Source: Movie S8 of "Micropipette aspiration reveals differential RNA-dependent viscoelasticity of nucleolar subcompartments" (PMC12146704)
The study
The authors use a fine glass pipette to suck in and push out nucleoli inside oocyte nuclei isolated into mineral oil. They measure how the nucleolar subcompartments deform and test what RNA contributes to their material properties.

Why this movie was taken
It belongs to the RNA degradation experiments. The isolated nucleus was injected with RNase A (about 0.3 nl of 10 mg/ml; imaging starts about 10 min or more after injection). A nucleolus that has been aspirated into the pipette is then ejected. Magenta is NPM1-RFP, marking the granular component (GC, outer compartment); green is FIB1-eGFP, marking the dense fibrillar component (DFC, inner compartment). Confocal fluorescence is overlaid on DIC, which helps show the pipette, seen here as a vertical tube. Single panel; the printed clock (min:s) runs from 00:00 to 01:28, about 2 s per frame. Scale bar 3 µm.

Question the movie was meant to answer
After RNase A treatment, what happens to the shape of the GC and DFC as the nucleolus is pushed out of the pipette, and how quickly?

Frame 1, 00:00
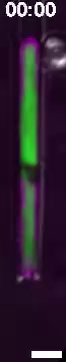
The oocyte nucleus holds hundreds of extrachromosomal nucleoli, each organised around amplified rDNA. In Xenopus oocyte nucleoli, rRNA is transcribed in a fibrillar core, processed in the fibrillarin-rich DFC around it, and assembled into ribosomal subunits in the NPM1-rich GC outside (PMC6050040). NPM1 binds rRNA and ribosomal proteins through many weak contacts, and other work treats the compartments as immiscible condensates, with the DFC usually the more viscous or solid-like. RNA is therefore a candidate for the mesh that resists flow. Here RNase A has had at least about ten minutes to cut accessible RNA, and ejection will test whether each compartment rounds up like a liquid, recoils elastically or keeps its imposed shape.

At present the nucleolus is confined in the pipette, drawn into a thread roughly 23 µm long and under 2 µm wide, reaching down to the mouth. The layering survives: FIB1 fills the core, and NPM1 caps both ends and forms a thin sheath. The sheath is not continuous, being undetectable beside the mouth-side half of the brighter DFC segment, where the GC is displaced or too thin to resolve. The DFC has stretched along with the GC, in a brighter inner segment and a dimmer one nearer the mouth. Between them lies a gap poor in both markers: perhaps fibrillar-core material or a vacuole, neither of which these markers label, or trapped nucleoplasm or a break. The glass imposes this shape, so it says nothing yet about relaxation.

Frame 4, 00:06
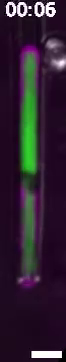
The pressure is now pushing the nucleolus out, and so far it slides down the pipette almost as one plug. Its inner end, the marker-poor gap and the leading GC have each advanced about 0.8–0.9 µm in 6 s (roughly 0.15 µm/s), with little change in length. The gap keeps its size and slanted lower edge as it travels, so it belongs to the nucleolar material rather than to a spot on the glass, though fibrillar-core material, vacuole, trapped nucleoplasm and break all remain possible. It neither closes nor widens clearly, so the two DFC segments are not yet visibly merging or separating.

The GC emerges first, as a small NPM1 cap bulging from the mouth with the DFC still behind it. Surface tension probably helps round this cap, but too little is free to judge relaxation.

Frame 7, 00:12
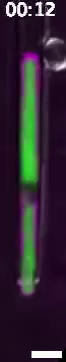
The nucleolus is still being driven out as a nearly rigid-looking plug: its inner end and leading tip each advance about 0.7–0.9 µm in 6 s, and overall length stays close to 23 µm. Viscous drag and confinement by the glass probably still set its shape.

The new event is that the DFC has reached the opening, so FIB1 now fills the protruding tip, with NPM1 only a thin or overlapping coat over it. This finger, about 1.2 µm long, has a rounded end but stays roughly as wide as the bore. The DFC therefore has not swelled on release, though it has been free for only seconds.

The FIB1-poor gap persists and may be slightly longer, with weak NPM1 signal in its lower part, so GC material may bridge the DFC segments there. Focus drifted and recovered, so the brighter lower DFC does not mean FIB1 was recruited, and its earlier dimness was probably largely optical.

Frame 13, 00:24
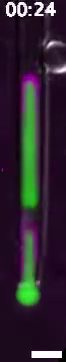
The freed DFC is now behaving like a liquid. Instead of extending its finger, it widens past the bore by about 00:18 and is a nearly round bead by 00:20, growing to about 2.4 µm across by 00:24. The inner end still advances steadily (about 2 µm in 12 s), but the tip moves only about half as far, so emerging material goes into width. The bead's volume roughly matches what was pushed out, so swelling is not needed. Surface tension therefore probably reshapes this DFC within seconds, as expected if RNase A cut an RNA mesh. Elastic recoil on leaving the glass could contribute, and this movie contains no untreated comparison.

Inside the pipette, the outer DFC segment shortens and thins as it feeds the bead. Its rear end moves about 2.9 µm, ahead of the 2.3 µm covered by the inner segment's front, so the FIB1-poor gap lengthens from about 1.5 to 2.1 µm while the inner segment keeps its length. Weak NPM1 signal occupies the lengthening part, so GC probably fills in behind the retreating DFC. NPM1 still flanks the thread but forms no clear shell on the bead, so the GC is probably lagging behind or spread too thin to resolve.

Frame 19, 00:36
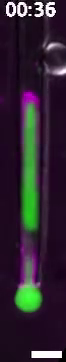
The free DFC keeps taking in material while staying round. From 00:24 to 00:36 its bead grows gradually from about 2.4 to 2.7 µm across, so relaxation keeps pace with delivery. That strengthens the liquid-like reading over a single elastic recoil. The added volume, about 3–4 µm³, is roughly what the advancing column displaces, so swelling still isn't needed.

The compartments are now sliding past each other inside the pipette. The outer DFC segment drains into the bead, its rear end advancing about 2.7 µm while the nucleolus's inner end advances about 1.7 µm. NPM1 stays around the thinning FIB1 thread, and the inner GC cap thickens slightly as the DFC ahead of it moves faster. The GC probably lags through wall drag or wetting of the glass, while the DFC core flows through it.

NPM1 signal now reaches close to the inner DFC segment along one side of the gap, favouring a GC bridge over a complete break. The bead still lacks a clear NPM1 shell.

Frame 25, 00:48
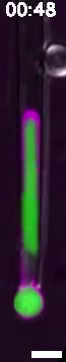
The GC has begun to catch up with the freed DFC, and the nucleolus is rebuilding its core-and-shell layout outside the pipette. As the last FIB1 thread of the outer DFC segment drains into the bead, the NPM1 flanking it shortens toward the mouth. NPM1 then appears on the bead, first along one side by about 00:44 and by 00:48 as a thin, uneven rim reaching the far pole. This supports the idea that the GC lagged. It probably now spreads over the DFC by wetting, although a thin coat or focus change could affect when the rim becomes visible. The FIB1 and NPM1 signals stay largely separate, so RNase A has not made the compartments mix.

The bead remains round, growing from about 2.7 to 2.9 µm. The inner DFC segment is still thread-like: its leading end advances about 2.4 µm, its rear 1.7 µm, so it stretches slightly. The FIB1-poor gap, about 3 µm long, now separates it from the bead; the inner GC cap no longer clearly thickens.

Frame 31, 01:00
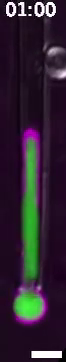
The GC is now the main material leaving the pipette, and it is flowing around the DFC bead. The FIB1-poor gap shrinks from about 3 to just over 1 µm, and over the same seconds the NPM1 rim thickens and brightens, mostly at the far pole and along one side. The simplest reading is that GC material bridging the gap drains out and wets the bead, strengthening the case for a mobile GC after RNase A. The shell is still uneven, so it has not equilibrated.

With no DFC arriving, the FIB1 core hardly grows (about 2.9 to 3.0 µm) and stays nearly round, arguing against continuing swelling. A dark patch at its mouth-facing edge may be marker-poor fluid expelled from the gap.

The inner DFC segment still moves ahead of its surroundings: its front advances about 2.5 µm and its rear about 1.9 µm, lengthening and narrowing it slightly. It has not yet reached the bead, so DFC fusion remains untested.

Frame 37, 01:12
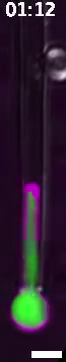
The inner DFC segment has now reached the freed bead and appears to coalesce with it, the fusion test that was missing. FIB1 signal bridges the last gap by about 01:02–01:04. The incoming DFC then feeds a single, nearly round body that grows from about 3.0 to 3.4 µm, with no persistent dumbbell. This supports a liquid-like DFC after RNase A, although pressure is driving the two together and merging is not uniform. The FIB1-poor patch at the bead's mouth-facing edge becomes, by 01:04, a dimmer crescent along one side. The NPM1 rim beside the crescent fades while it stays bright at the far pole, so trapped GC is an unlikely explanation. The crescent is probably gap material poor in both markers, such as fibrillar core or fluid, carried onto the bead, though incomplete merging or tilt out of focus could contribute.

Ejection also accelerates from about 0.2 to 0.6 µm/s. A shorter plug has less wall drag, but its length in the glass falls only by about a third. Capillary pull by the bead, easier flow of the remaining material or a pressure change may therefore contribute.

Inside the pipette, the rear DFC thins within a more prominent NPM1 sheath, so its core still drains ahead of the GC. NPM1 continues to rim the bead unevenly.

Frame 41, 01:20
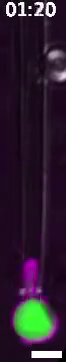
The DFC has almost completely drained from the pipette, leaving the GC as the last material to leave. The FIB1 thread thins inside its NPM1 sheath and is barely detectable by 01:20, without visibly pinching into droplets. What remains in the glass is an NPM1-rich plug about 3 µm long, and NPM1 now occupies the neck as the DFC moves clear of the mouth. This fits a DFC core flowing ahead of a GC slowed by the wall. The plug's inner end speeds up from about 0.7 to 1.1 µm/s, probably because less material drags on the glass, though a pressure change is possible.

The freed DFC enlarges to roughly 3.8 µm, but its dimmer crescent persists and from 01:18 sharpens into a FIB1-poor wedge with a flattened DFC edge. By 01:20 the NPM1 rim is nearly missing beside the wedge, so the wedge is probably not GC. Material poor in both markers, such as fibrillar core or expelled fluid, may be indenting the DFC, or faster inflow may outpace surface tension; tilt out of focus could also contribute. Elsewhere NPM1 still rims the DFC unevenly, thickening near the far pole, so the shell has not relaxed.

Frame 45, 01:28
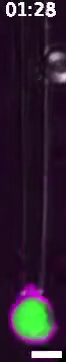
The GC is now completely free and relaxes within seconds, largely restoring the nucleolus's core-and-shell form. The NPM1 plug clears the mouth by 01:22 as a bore-wide stalk about 2 µm long. By 01:26 it leans, shortens and broadens into a low mound, with NPM1 spreading over the mouth-facing DFC. This fits a liquid GC driven by surface tension and wetting, although motion of the expelled fluid may have bent the stalk.

The FIB1 core ends nearly round at just under 4 µm. Its side notch, poor in both markers, persists through 01:26 and interrupts the NPM1 rim. By 01:28 it appears smaller, perhaps partly by rotation, but the rim stays weak there, so full relaxation is not shown. The nucleolus has also moved back and NPM1 re-enters the mouth, probably through slight suction or capillary attraction to the glass.

The study's ejections filmed without RNase are much slower. There, a GC stalk about 4 µm long is still a distinct knob nearly a minute after release, and an ejected DFC still protrudes after ten minutes. These seconds-scale responses therefore support RNA resisting flow in both compartments, though nucleolus size, shape and pressure were not matched.

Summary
A *Xenopus* nucleolus layers an NPM1-rich GC, where ribosomal subunits assemble, around a fibrillarin-rich DFC, where pre-rRNA is processed. RNA may link components within each layer and resist flow. After RNase A, this nucleolus begins as a 23 µm thread held by the glass, its DFC split into two segments by a FIB1-poor gap (00:00). It slides out almost as a plug, and a bore-wide DFC finger emerges (00:12). By about 00:20 the finger has become a round bead, which stays round while growing to 2.9 µm by 00:48. NPM1 lags, then spreads over the bead from about 00:44. The second DFC segment reaches the bead at about 01:02 and appears to coalesce with it, leaving a marker-poor crescent along one side. Ejection accelerates, the DFC drains, and the last GC clears the mouth by 01:22, its stalk collapsing into a low mound by 01:26. The nucleolus ends as a nearly round DFC just under 4 µm wide inside an uneven GC shell. That core's volume roughly matches the original FIB1 thread, so neither swelling nor large loss is needed.

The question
Both compartments abandon the thread shape and round up within seconds. The DFC goes from finger to bead between 00:12 and 00:20, stays nearly round while fed (00:24–01:12), and takes up the second segment without a lasting dumbbell. The GC coats it from 00:44, and its final stalk relaxes in roughly 4–6 s (01:22–01:28). Delivery limits much of the DFC's rounding, so its intrinsic relaxation could be faster. The movie answers shape and approximate speed clearly for the DFC, but only partly for the GC, whose rim is still uneven and touching the mouth at 01:28.

This movie alone cannot show that RNase A caused the fluidity, but the study's companion movies support it. Without RNase, an ejected GC stalk takes about a minute or more to flatten (Movie S3) and an ejected DFC still protrudes after 10 min (Movie S4). DFCs merge over tens of minutes untreated (Movie S6) but round up within tens of seconds after RNase A (Movie S7). Sizes and forces differ, so these comparisons give direction and rough scale rather than a matched ratio.

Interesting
1. The compartments stay distinct while flowing, as they do in the RNase-treated DFCs of Movie S7. Layering may therefore depend less on intact RNA than resistance to flow does, with protein interactions maintaining the interface. Confidence is high for separation, low for the cause, because residual RNA is unknown. Test: stain RNA and measure NPM1 and FIB1 partitioning across RNase doses.

2. The DFC core drains ahead of its NPM1 sheath (00:36–01:20). Wall drag or GC wetting of the glass could hold the sheath back, or the DFC could have become the easier-flowing phase. Confidence is high for the lag, low for the mechanism. Test: vary pipette coating, bore and pressure, and compare FRAP in both compartments.

3. A FIB1-poor gap separates the DFC segments. As it closes, a FIB1-poor patch appears at the bead's mouth-facing edge (01:00), becomes a side crescent (by 01:04) and then a notch that interrupts the NPM1 rim (01:18–01:26, smaller by 01:28). Because the notch is poor in both markers, it is probably not GC. It may be gap material carried along, such as the rDNA-bearing fibrillar core, a vacuole or nucleoplasm; DFCs in the companion movies contain similar FIB1-poor inclusions. If it is fibrillar core, that layer might round up more slowly than the other two after RNase A. Confidence is moderate for continuity from patch to notch, low for identity, and tilt out of focus could contribute. Test: fast z-stacks with an rDNA or RNA polymerase I label and an inert nucleoplasmic dye, imaged for longer.

